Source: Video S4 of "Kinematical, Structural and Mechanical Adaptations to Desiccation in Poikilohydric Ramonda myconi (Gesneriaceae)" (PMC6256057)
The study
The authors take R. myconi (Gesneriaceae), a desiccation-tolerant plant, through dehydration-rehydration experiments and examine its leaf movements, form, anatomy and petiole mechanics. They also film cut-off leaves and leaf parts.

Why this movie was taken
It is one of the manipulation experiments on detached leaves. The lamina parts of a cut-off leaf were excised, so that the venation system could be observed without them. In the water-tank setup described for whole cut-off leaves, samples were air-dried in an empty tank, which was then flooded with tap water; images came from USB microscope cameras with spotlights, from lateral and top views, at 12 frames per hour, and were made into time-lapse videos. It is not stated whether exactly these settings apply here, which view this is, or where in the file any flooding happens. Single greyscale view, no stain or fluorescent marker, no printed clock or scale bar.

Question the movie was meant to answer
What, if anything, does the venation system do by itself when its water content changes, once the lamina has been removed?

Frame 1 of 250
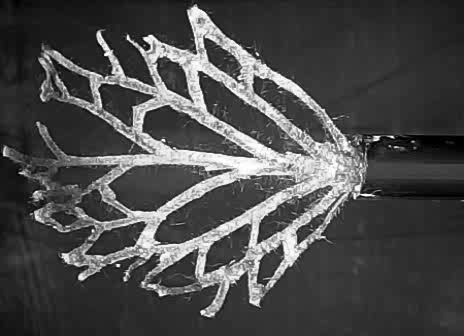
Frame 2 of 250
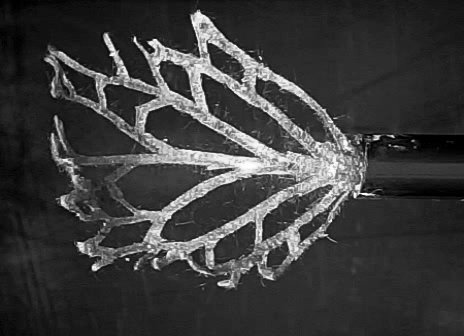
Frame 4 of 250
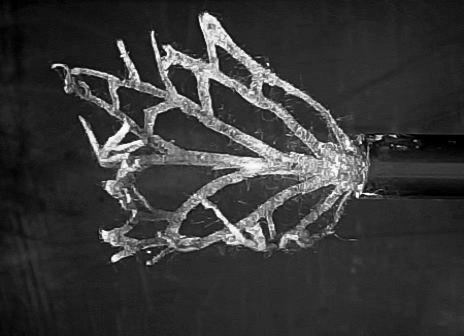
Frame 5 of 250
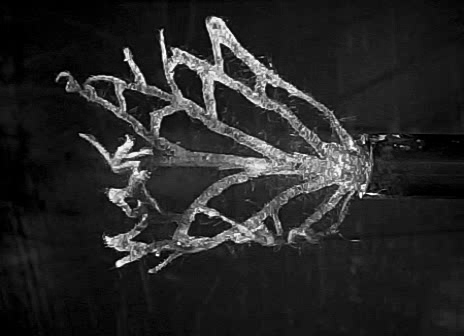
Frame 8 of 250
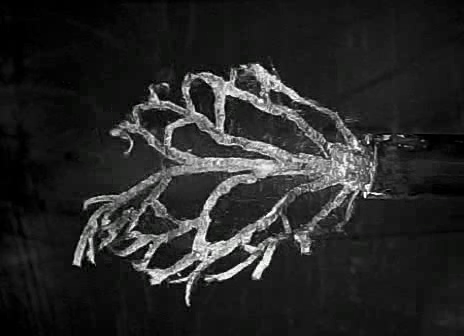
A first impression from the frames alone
Ribs close and partly reopen with no blade to pull them. Seen: with the lamina removed, the spread network rolls into a compact fist while apparently drying. It stays locked while dry, then unrolls substantially after flooding between frames 130 and 131. Shrinking mesophyll is therefore not required for either direction, and the ribs must carry their own bending machinery. Inference: parenchyma on the two faces of a rib shrinks and swells unequally around stiffer tissue. Remnants of lamina along the ribs, or coupling by cross-veins, could contribute. The movie does not separate living turgor from passive wall swelling.

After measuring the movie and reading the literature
Leaf veins fold and partly reopen without blade
In one leaf of a drought-surviving plant, the network of ribs left after the blade was cut out crumpled as it dried and stretched out again in water without regaining its flat fan; the study itself reports the folding and attributes it to passive shrinking and swelling.

Ramonda myconi folds its leaves as it dries and opens them after rewetting. This movie asks what the ribs do once the blade between them is cut away. It shows one leaf, and the cause of the motion is untested in it: there is no killed-tissue control and no single cleaned rib.

The observation stands. The fan crumples first at its thin edges, then the thick central ribs roll over. Convex area falls from 79,009 to about 14,900 px by frame 60, 19% of the start, and changes little until flooding. The main jumps, at frames 91, 93 and 131, lie outside the folding. After flooding the ribs uncoil within about ten frames; convex area peaks at 57% of the start and reach settles near 63%. The network then swings and is foreshortened, and bubbles collect on ribs and inert holder alike, so these figures understate how straight the ribs became.

Video 5 is the only other stripped vein system. Its ribs, cut free of cross-veins and clamped flat, shorten, bend at some tips and lengthen again in water, ending curved (Fig 6Q-S). Coupling by cross-veins is thus not needed for shortening and some bending. Whole leaves reopened in 2 of 2 views of Video 2 and 3 of 3 cycles of Video 3.

The interpretation is partly supported. Blade spanning the ribs is not required for folding or substantial re-extension in this leaf. That no mesophyll is needed is not shown: sections show leaf parenchyma running continuously over the ribs (Fig S3E), and Video 5 ribs have ragged green margins, although S4 ribs look cleanly trimmed. Unequal shrinkage across the rib fits the midrib, whose lignified tissue lies toward the lower face; the smaller vein looks more central, which counts against a single mechanism for all ribs. Turgor and wall swelling cannot be separated.

The core is not new. The paper says the stripped leaf folded like a whole one, cites this movie among those showing vein expansion, concludes that veins and petiole actuate while the lamina fine-tunes, and proposes a passive petiole bilayer. Selaginella stems, living and dead, curl by the same principle.

What I did not find there is that the stripped network fails to regain its fan. Both stripped systems ended misshapen, but cutting, clamping, bubbles and view angle could each explain that. I score the finding as real, ordinary and already in the source paper.

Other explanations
1. Leftover blade strips bend the ribs: about 15% as main cause, likely as a contributor. For: ragged green margins in Video 5; tissue continuity in Fig S3E. Against: S4 ribs at frame 1 are cleanly trimmed with only hairs and few ragged spots, at this resolution, and thick ribs roll; petioles contract against loads (Fig 6T). Untested.
2. Gravity or wilting only: about 5%. For: early droop. Against: tips curl in several directions into a compact, stable form; the clamped Video 5 system also contracts.
3. Buoyancy, bubbles or water disturbance cause the reopening: about 10% for extension, about 40% for the reorientation at 140-150. For: bubbles cover ribs and the inert holder. Against: most unrolling (131-138) precedes heavy bubble cover; Video 5 ribs lengthen lying in a dish.
4. Living turgor versus passive wall swelling: not separable in this movie. The paper favours passive swelling (79% mass recovery of petiole pieces; repeat cycles), without a killed control.
5. Editing or camera artefact: under 2%; the jumps lie outside the main folding.

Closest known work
Nearest: PMC6256057 (opened; the source): same movie, same conclusion; left over is only the measurement of S4 and its incomplete return.
PMC6833318 (opened): isolated Selaginella lepidophylla stems reversibly curl by adaxial-abaxial gradients, in living and dead tissue. Same principle; stems of a lycophyte, not leaf ribs.
PMC8566288 (opened): Pleopeltis fern rachis curls along with pinnae, stipe shape recovers; blade not removed.
PMC6965169 (not opened, abstract opening only): wall stiffness in Selaginella stems.
Rafsanjani 2015, Rakic 2017: only as cited by the source. Seven searches gave no other stripped-rib study.

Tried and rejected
Rib width over time gave median 11.3 px wet (frame 1), 8 dry (90, 130) and 8-10.8 rewetted: in the expected direction, but blur, overlap, threshold and bubbles dominate, so it is not evidence. Convex area after 145 is unreliable (bubbles, particles), so reach was added; the 99th percentile at frame 92 (199 px) is a background outlier. Video 3 segmentation fails in dry frames (e.g. 127-183, 281-351) through background reflections. Hours not assigned: 12 frames per hour is not certain for this file, so speeds were not compared with whole leaves.

